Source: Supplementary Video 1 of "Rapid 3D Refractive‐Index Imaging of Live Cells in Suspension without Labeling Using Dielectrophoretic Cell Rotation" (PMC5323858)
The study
The authors combine interferometric microscopy with a microfluidic chip whose electrodes exert dielectrophoretic (DEP) forces on cells, aiming to image single unattached cells in 3D without labels or mechanical contact.

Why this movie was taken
It documents the electrode layout and the cell handling procedure. It is bright-field imaging, used as the control view; there are no labels, so grey levels are not a marker. The cells are live human MCF-7 breast cancer cells suspended in PBS, in a channel 35 µm high. Platinum electrodes 15 µm wide on the top and bottom glass carry radio-frequency voltages (2-2.5 V, 0.9-2.25 MHz). The design includes deflector electrodes, a zigzag electrode and an eight-electrode field cage (four above, four below). The field of view differs between the first and last frames; the last has enlarged inset views of a cell between dark electrode tips. Objectives were 10× and 60×. The printed clock runs from 0 to 114 s; scale bar 200 µm for the wide view, with none printed on the insets.

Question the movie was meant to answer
How do cells move and behave in the channel and near the different electrodes?

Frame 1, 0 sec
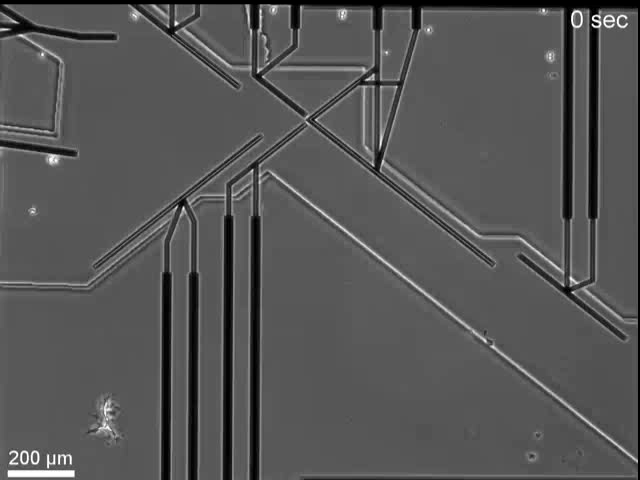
The living parts here are MCF-7 cells, epithelial breast cancer cells that normally spread on a surface and hold on to their neighbours. Once detached, such cells generally round up as adhesions are lost and cortical actomyosin tension dominates. In a radio-frequency field, an intact plasma membrane acts as a thin insulator around conductive cytoplasm. At around 1 MHz in salty PBS, cells are usually less polarizable than the medium, so negative dielectrophoresis should push them away from strong field at the electrode edges. Flow would carry them while deflectors, zigzag and cage steer or hold them, and the movie asks whether single cells can be handled this way without contact.

At clock 0, cells are sparse and the junction between the deflector electrodes is empty. A few compact, refractile bodies lie toward the channel's left side, including a close pair beside an electrode there; their size, roughly 20 µm with their halos, and rounded form suit suspended MCF-7 cells. Similar bodies beyond the junction could be cells in another branch, stranded cells or debris, and the close-up area holds no clear cell. One frame cannot show whether the cells are drifting, settled or stuck, whether the field is on, or whether they are viable.

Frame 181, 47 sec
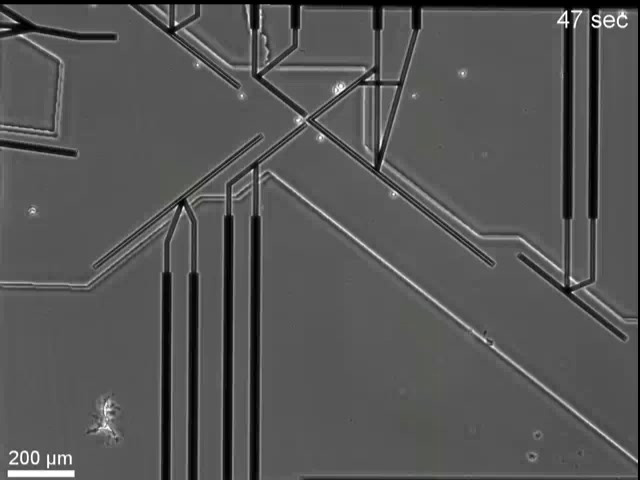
Flow carries the MCF-7 cells passively, and the electrodes sort them at the junction, some of them one by one. A pair of separate cells drifts in at roughly 20 µm/s, then runs along the inner side of the lower deflector instead of crossing it. That sideways push fits negative dielectrophoresis, because the insulating membrane makes each cell less polarizable than PBS.

The route depends on which upstream arm of the junction shows a pale central line, probably the mark of an energised electrode. Until about 31 s the lower arm has the line and the upper arm is plain; a touching doublet and several single cells cross the plain arm into the pocket above, and some continue into the upper branch. The pattern swaps at about 31, 39, 43 and 46 s. While the lower arm is plain, one cell enters the lower outlet at about 38 s and the leader of the pair follows at about 45 s; in between, another cell crosses the plain upper arm into the pocket. Operator switching explains this better than cell size, since single cells take both routes.

The doublet tumbles as one body, so its two cells really touch. Later arrivals gather with it against the far arm of the pocket from 31 s. The cells stay compact, with no visible spreading or crawling, but viability cannot be judged at this scale. One cell on the left never moves, so it is probably stuck.

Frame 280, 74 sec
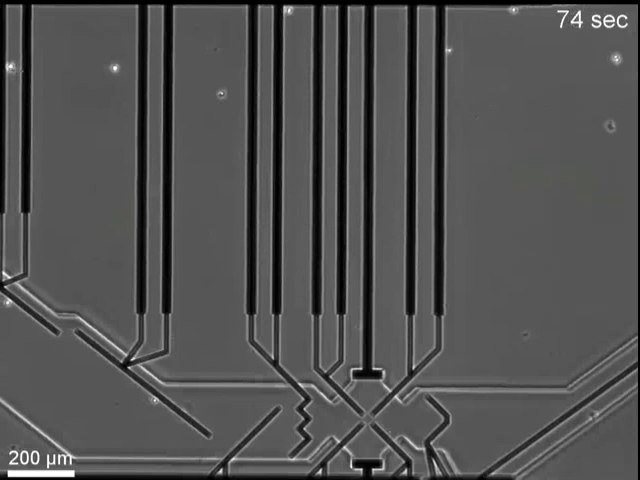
The two MCF-7 cells already in the lower outlet ride the flow as single, well-separated cells toward the zigzag and field cage, which still looks empty at 74 s. The view pans with them. Against the electrodes, the leader speeds up from roughly 35 to 50 µm/s and the gap between the cells nearly doubles, from about 280 to 530 µm, probably because they sit on streamlines of different speed. Both stay within about a cell diameter of the electrode line and pass its breaks without crossing. Negative DEP may hold them off, but these electrodes run parallel to the flow, so drag alone could explain it. They stay compact, with no visible swelling or bursting.

At the junction, the cell that had travelled just behind the follower takes the other route. The upper arm is now plain, and this cell crosses it into the pocket at 48-50 s together with another arrival. Neighbours in the same stream thus end in different outlets, as switching would produce. The pale lines vanish from every electrode as the view starts to move, so they may be drawn markers and the field cannot be read during the pan.

The pocket cluster splits from about 48 s, and its cells file down the upper branch one behind another, so at least part of it was loosely held.

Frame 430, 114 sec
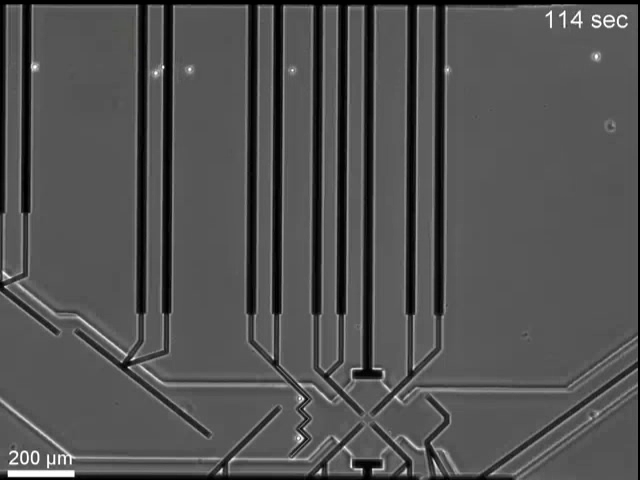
The zigzag now parks the two MCF-7 cells one by one against the flow. The leader, carried at about 40 µm/s, shifts some 130 µm sideways along the opposing deflector and stops on the upstream side of the upper notch by 87 s. It is still there at 114 s. The follower arrives at that deflector at about 100 s, just as the pale line along it disappears. It crosses straight over without a sideways shift and rests in the lower notch from about 105 s, some 120 µm from the leader.

The contrast between the two cells is close to an on-off comparison: the same electrode turns a cell while it is marked and lets one pass once it is plain, so the operator probably switched it off to fill a second notch. Both cells stop at the zigzag, which keeps its line throughout. The stream was still running, so the leader was not idle in still fluid; drag probably presses each cell into a notch while negative DEP repels it from the metal. Adhesion is less likely but untested without a release.

Both stay compact, and the cage appears empty. In the other branch, two faster cells catch up with a nearly stationary one at about 105 s, the three move off together, and at least one has separated by 114 s. Contact there is therefore brief and weak, or only overlap.

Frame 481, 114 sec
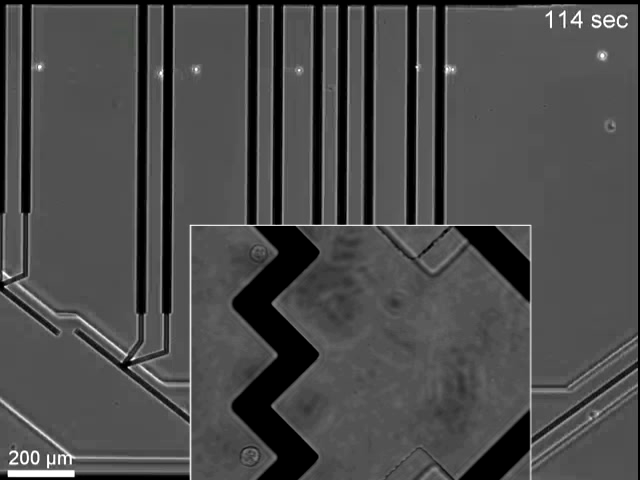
The two MCF-7 cells stay held in their notches, and the enlarged view shows that the field stops each one short of the electrode. Clear gaps, roughly 6 µm for the upper cell and 10 µm for the lower, separate them from the metal. This favours a balance between drag and negative DEP over adhesion to the platinum, though contact with the glass above or below cannot be excluded. The lower cell looks slightly larger and sits farther back. DEP force grows with cell volume and drag roughly with radius, so size could explain this, but two cells prove little. An empty notch lies between them.

Both cells are round, about 10-12 µm by the electrode scale, with sharp outlines, granular interiors and no obvious blebs. Intact membranes are likely but untested. Elsewhere, free cells drift about 20 µm downstream before the picture freezes, so the stillness afterwards says nothing about trap stability.

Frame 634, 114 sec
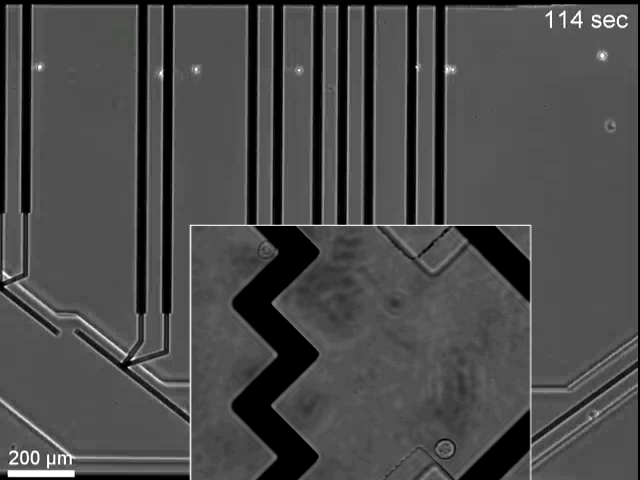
The zigzag now lets one MCF-7 cell go while still holding the other. The lower cell creeps toward the platinum, passes across it within the fluid gap between the electrode layers, emerges downstream and travels about 100 µm in all. This release shows it was not firmly stuck. The upper cell also advances about 4 µm until it nearly touches the electrode edge, so drag probably gained on the field barrier at both notches, through lower voltage or faster flow.

My earlier idea that greater size might explain the lower cell's wider stand-off now looks weak, since it escaped first; local flow, height in the channel or dielectric properties may matter more.

Its steps shorten as it nears the slanted electrodes downstream, perhaps because their field opposes it or flow slackens. Just past the zigzag its outline looks angular, then round again, which could be tumbling, defocus or brief deformation. It shows no obvious rupture, though viability remains untested.

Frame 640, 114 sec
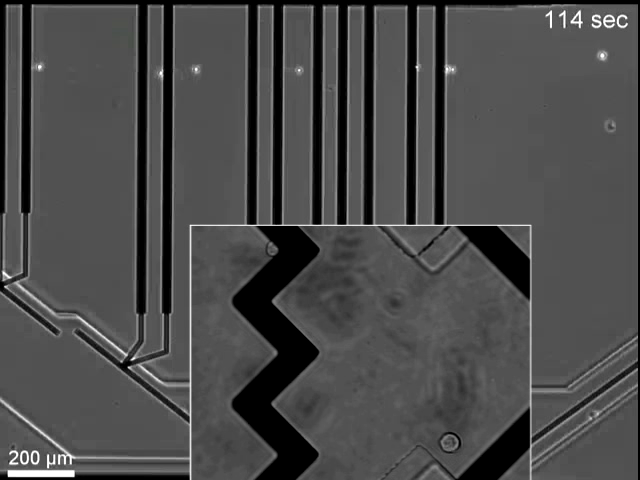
The second notch is now giving way too. The upper MCF-7 cell creeps about 3 µm further downstream, and roughly a third of it is now hidden by the opaque platinum. It is probably entering the fluid gap between the upper and lower electrodes, as the lower cell did, so drag seems to be overcoming the field barrier here as well. Its visible edge stays smooth and rounded, so it shows no obvious squeezing, and it has not yet come through.

The released cell has turned. It moves about 3 µm nearly parallel to the slanted electrode, keeping a gap of roughly 10 µm and heading toward the space between the two slanted arms. This strengthens the idea that negative DEP opposes its approach to the metal and guides it sideways, although flow converging in that direction could do the same over so short a step. It stays round and granular, with no visible blebs or swelling.

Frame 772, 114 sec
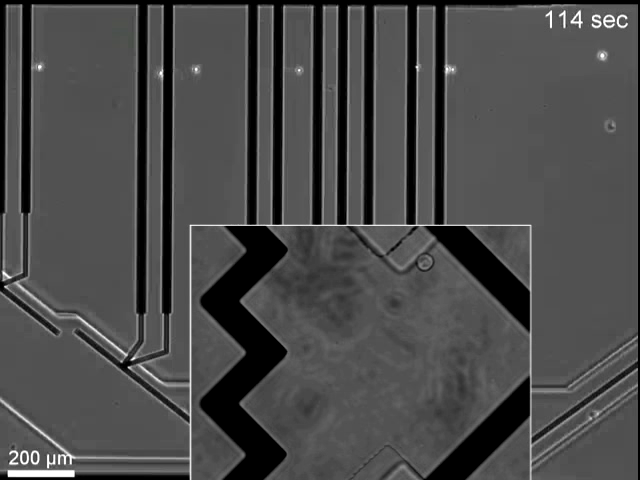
The zigzag has now released both MCF-7 cells, and the slanted electrodes downstream steer them toward the gap between the arms. The upper cell disappears completely behind the platinum, emerges still in one piece, and runs straight downstream by roughly 16 µm per equal stretch of playback. Within about a cell diameter of the upper arm it turns to follow the metal. It crosses the thin outline beside the arm without deflecting, so that outline is no visible barrier.

The first cell slides along the lower arm, keeping a gap of about 9 µm and lengthening its steps until it leaves the view. Its earlier slowing was therefore probably local opposition from the field, not stream-wide slackening. Opposite turns at opposing arms fit negative DEP well, though flow funnelling inward could contribute.

The second cell looks uneven just after emerging, as the first did, then round again, suggesting tumbling or a height change; neither shows obvious damage.

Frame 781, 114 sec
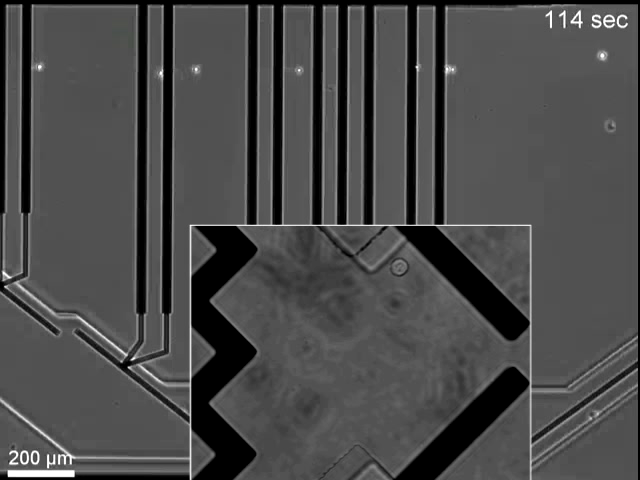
The second MCF-7 cell has made its turn and now slides along the upper arm toward the opening between the arms. Relative to the electrodes it moves only about 4 µm, almost parallel to the metal, and keeps a gap of roughly 7 µm; most of its apparent backward shift is the view panning. The steady gap fits negative DEP cancelling the part of the drag that presses the cell toward the arm, leaving the part that runs along it. Its steps start very short and lengthen, as the first cell's did, so both seem to stall at the turn and then speed up, probably as flow converges.

The opening, now in view, is about 14 µm wide, only slightly more than this 10 µm cell. The first cell is not waiting there, so it probably passed through, although its crossing was not seen. The visible cell stays round and granular, with no obvious blebs or swelling.

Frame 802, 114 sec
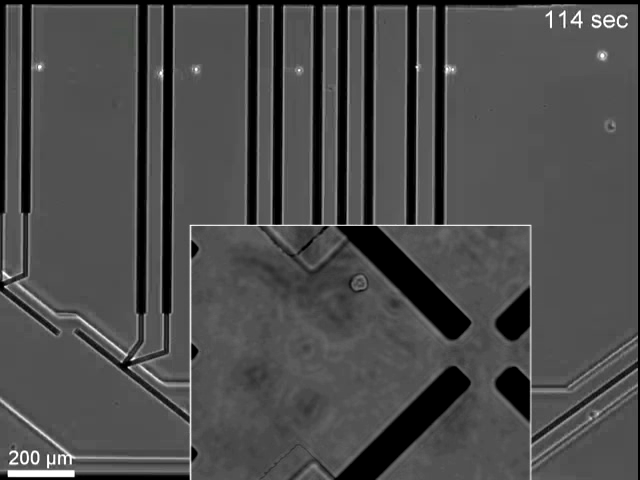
The second MCF-7 cell is being funnelled toward the field cage. It slides about 12 µm along the upper arm, roughly three times its advance in the previous interval, while keeping a gap of about 7 µm. Drag therefore carries it along the metal faster now, with negative DEP probably still keeping it off.

Two further tips appear beyond the opening, so what I called slanted deflector arms are probably the upstream electrodes of the field cage. The four tips surround a space about 14 µm across. In other negative-DEP cages, a field minimum at the centre can hold a cell without contact. Here the centre is empty, so the first cell is not held there; it probably passed through. The second cell is still some 75 µm away, so trapping is untested.

Its outline turns from round to slightly angular and its interior pattern shifts, perhaps because it rotates in shear near the arm or changes height. No rupture or large bleb is visible.

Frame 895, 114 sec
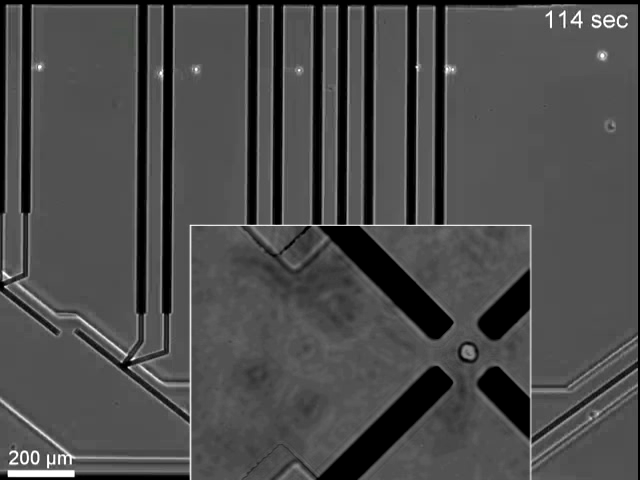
The second MCF-7 cell enters the field cage and now sits within about 1-2 µm of its centre. It follows the upper arm in nearly even steps of roughly 10 µm, its gap holding near 7-8 µm, so the balance between drag and negative DEP persists along the metal. At the mouth it turns straight downstream, and its last step is about 23 µm, probably because flow converges there or repulsion from behind helps push it in.

The cell fits between the arm tips without visible squeezing, which makes the first cell's presumed passage plausible. Its interior pattern shifts along the way, consistent with rotation. On entry its rim darkens and its centre brightens. This may mean a height change, perhaps toward the cage's field minimum, though changed focus or optics could contribute.

Being centred fits a negative-DEP trap, but the cell was still moving fast just before, so it could be passing through. It stays compact, with no obvious blebs.

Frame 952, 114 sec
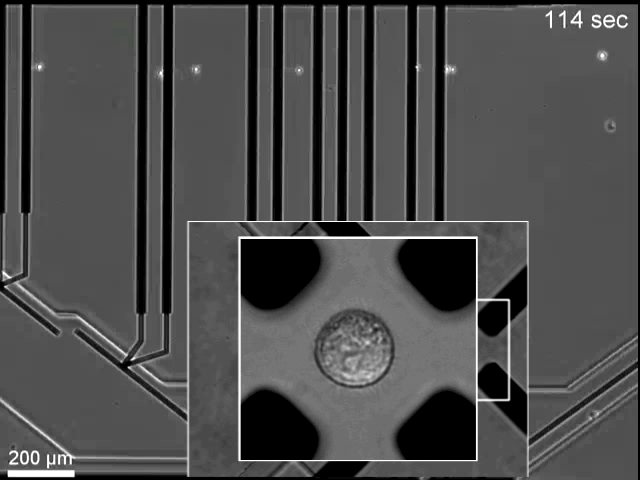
The field cage appears to hold a single MCF-7 cell. The lower-magnification picture freezes just after the second cell reaches the space between the four tips, so its stillness there does not show that it has stopped. In the enlarged view that follows, a cell sits at the centre, where a negative-DEP minimum would balance the drag with repulsion from all sides; trap stability is not yet shown.

The higher-magnification view shows the cell about 4-5 µm clear of every tip. Its nearly circular outline fits cortical tension dominating once adhesions are lost and gives no sign of field stretching. The granular interior is probably organelles and vesicles, with no distinct nucleus. Faint short streaks around the rim could be microvilli or retraction fibres, or optical fringes. No blebs appear, which is compatible with an intact membrane but does not prove viability.

Relative to the cage opening, this cell measures about 14-15 µm, against 10-11 µm before. It may be a different cell, or focus may have changed its apparent edge.

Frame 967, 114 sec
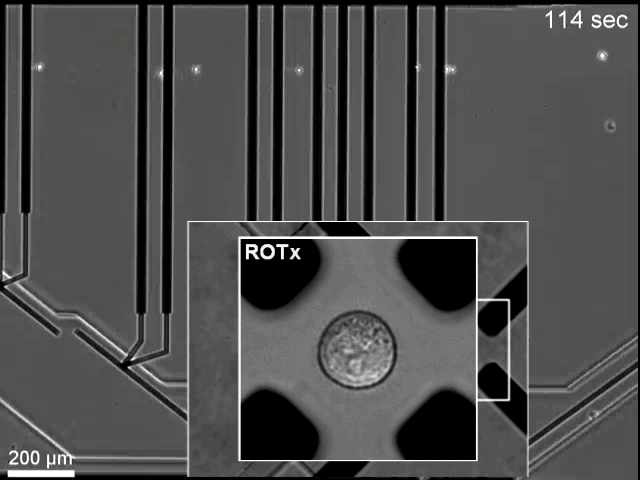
The field cage holds this MCF-7 cell steadily and has not yet begun to turn it. The view is live, because the fine texture of the cell changes a little while the tips stay fixed, yet the bright central patch, the granules above it and the outline keep their arrangement; the patch slips by only about 0.2 µm relative to the rim. That is too little to separate a slight roll from organelle movement or a small focus change. Holding position in this way without contact with any tip supports real trapping, with negative DEP restoring the cell whenever drag pushes it off centre.

The whole cell shifts about 0.6 µm downstream, mostly at the end, just as the label "ROTx" appears and its rim darkens. The electrode drive has probably changed and moved the force balance point, perhaps also in height. The label probably announces rotation about the x axis. In other cages, a rotating field applies a torque while a negative-DEP signal keeps the cell centred [PMC6771916], but sustained rotation is not yet visible here. The outline stays circular, with no blebs.

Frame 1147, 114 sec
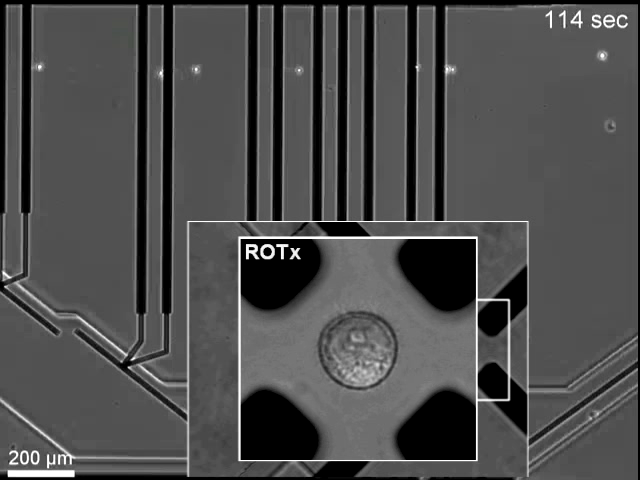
The trapped MCF-7 cell is now turning over and over about an axis lying across the view, which confirms last note's reading of "ROTx". Bright intracellular patches descend from the cell's upper half through its middle to its lower half, fade from view, and reappear above to repeat the sequence. The full pattern returns at even intervals, giving about four and a half turns at a steady pace. The stopped clock gives no true rate.

The rotating field probably induces a dipole that lags behind it as the membrane charges, and this torque balances fluid drag. The cell stays centred and clear of all four tips, so it spins without being pushed out of the trap.

The pattern returns about as closely after several turns as after one. The interior therefore turns with the cell as one body, with little organelle rearrangement or slip against the surface. The rim is thick and smooth for nearly the first two turns, then thinner and finely bristled during part of each later turn. A lasting change in height or focus probably exposed surface projections that pass through focus once per turn. The outline stays round, with no obvious blebs.

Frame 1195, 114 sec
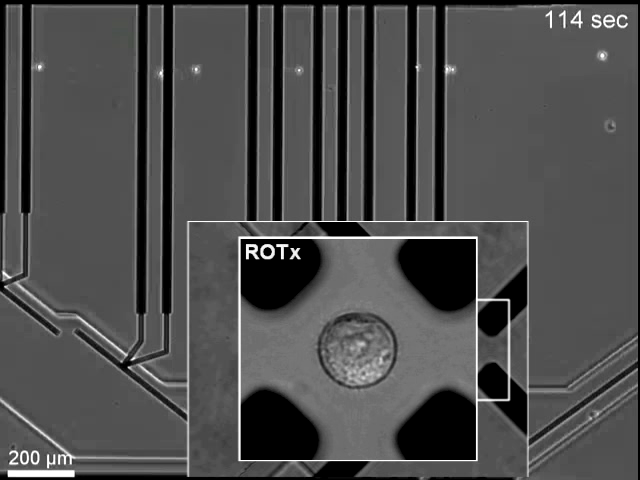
The trapped MCF-7 cell completes about one more turn and then stops, or nearly so, at the very end. A bright, ring-like body in the upper half, probably a large vesicle or vacuole, serves as a marker. It sinks through the middle to the lower half, is lost among other granules, and reappears in the upper half before starting down again. An off-centre organelle carried around an axis across the view should move this way, crossing in one direction on the face in focus and returning on the other; these views cannot tell which face is nearer. In the last moments the patches hardly shift, although a steady turn would have carried them visibly, so the torque has probably just been removed.

The rim again becomes fuzzy and finely bristled for part of the turn, then smooths. Since this recurs at the same phase of each recent turn, a patch of microvilli or retraction fibres rotating through focus is likelier than random wobble, though a wobble locked to the rotation remains possible.

The cell stays centred to within about 0.5 µm and round, so torque has spun it without visible stretching, and its granules keep their arrangement.

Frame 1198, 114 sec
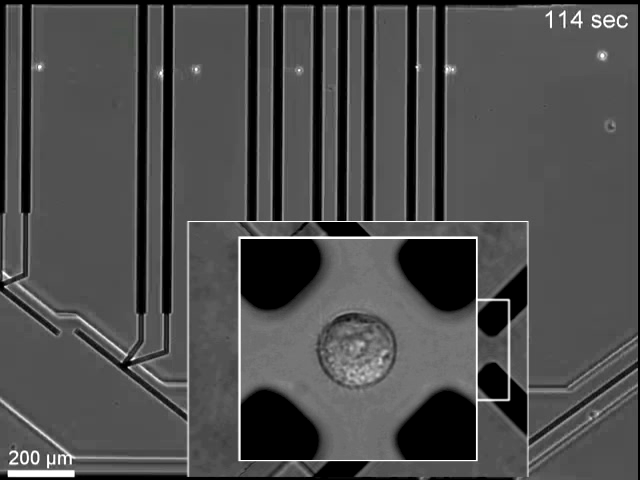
The trapped MCF-7 cell is at rest as the "ROTx" label disappears. Its bright central patch, the coarse granules in the lower half and the dark crescent under the upper rim keep nearly the same arrangement, moving by only about 0.1 µm. At its previous pace it would have turned by more than 25 degrees in this interval, so it has stopped turning and not merely slowed a little. If the operator has switched off the rotating field, the cell should stop almost at once: at this size, fluid drag far outweighs inertia, so a cell cannot coast. The label alone does not prove the switch, and a cut between recordings is possible.

The cell stays centred and clear of all four tips, which suggests that the negative-DEP cage still holds it whatever has happened to the torque. Its rim becomes a little fainter, perhaps through a small height change. It remains round, with no obvious blebs or swelling after the spin, though viability is still untested.

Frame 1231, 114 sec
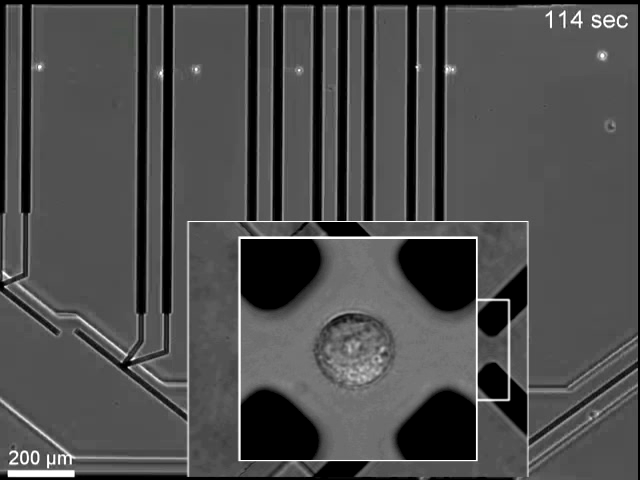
The trapped MCF-7 cell is resting in the cage, and its turning has now clearly stopped. Over a stretch in which it earlier completed about a full turn, the bright central patch, the vesicle-like spot near one side and the coarse granules in the lower half all keep their arrangement. This strengthens the view that the rotation came from an applied torque that was switched off, because the cell has no means of spinning itself.

Early on, the whole cell steps about 0.3-0.5 µm upstream and then stays there. The four tips do not shift with it, so the force balance probably moved slightly, perhaps as the electrode drive changed, though a cut between recordings remains possible. Small changes in granule contrast and a slightly fuzzier rim suggest a slight tilt or height change. The rim can therefore alter a little without a full turn. The outline stays round, with no blebs.

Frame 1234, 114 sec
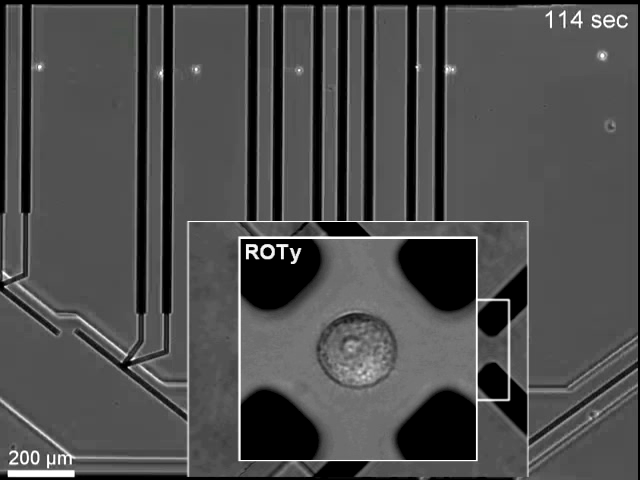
The trapped MCF-7 cell has changed orientation as the label "ROTy" appears, so the operator has probably switched the rotating field to a second axis, at right angles to the first. A ring-like body, perhaps a large vesicle, now lies about 1 µm upstream of the cell's centre, and the bright spot near the downstream edge is no longer visible. Turning about an axis running from the upper to the lower rim would carry organelles sideways while keeping their level, as this suggests. However, the sense and extent of the turn cannot be read here, and a cut between recordings remains possible. The lower half stays bright, but shaded illumination could keep it so at any orientation.

The whole cell also sits about 0.5 µm downstream of its resting place, roughly undoing its earlier upstream step. Similar small shifts around each change of label suggest that the electrode drive moves the force balance point. The rim is sharper and the outline still round, with no obvious blebs.

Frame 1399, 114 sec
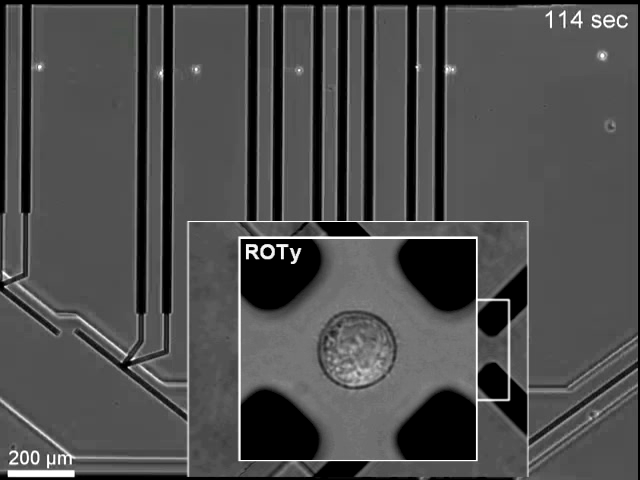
The trapped MCF-7 cell is now rotating about the second axis, which runs roughly from its upper to its lower rim. Ring-like vesicles or vacuoles cross the middle from the downstream toward the upstream side while staying near the same level, unlike the downward passage seen under "ROTx". They then disappear and return on the downstream side. The whole pattern recurs closely at even intervals, giving about four and a half turns at a steady pace. The direction is consistent, but these views cannot tell which face is in focus, so the true sense of rotation stays open.

The operator has probably redirected the rotating field, so the induced dipole lags in a different plane and its torque turns the cell this way. The cell stays within about 0.5 µm of the cage centre, so torque and trapping still work together.

The interior again returns to its arrangement turn after turn, so organelles are carried with the cell and not stirred inside it. The rim becomes fuzzy at the same phase of each turn, which fits unevenly spread surface projections or a slight wobble. The outline stays round, with no obvious blebs.

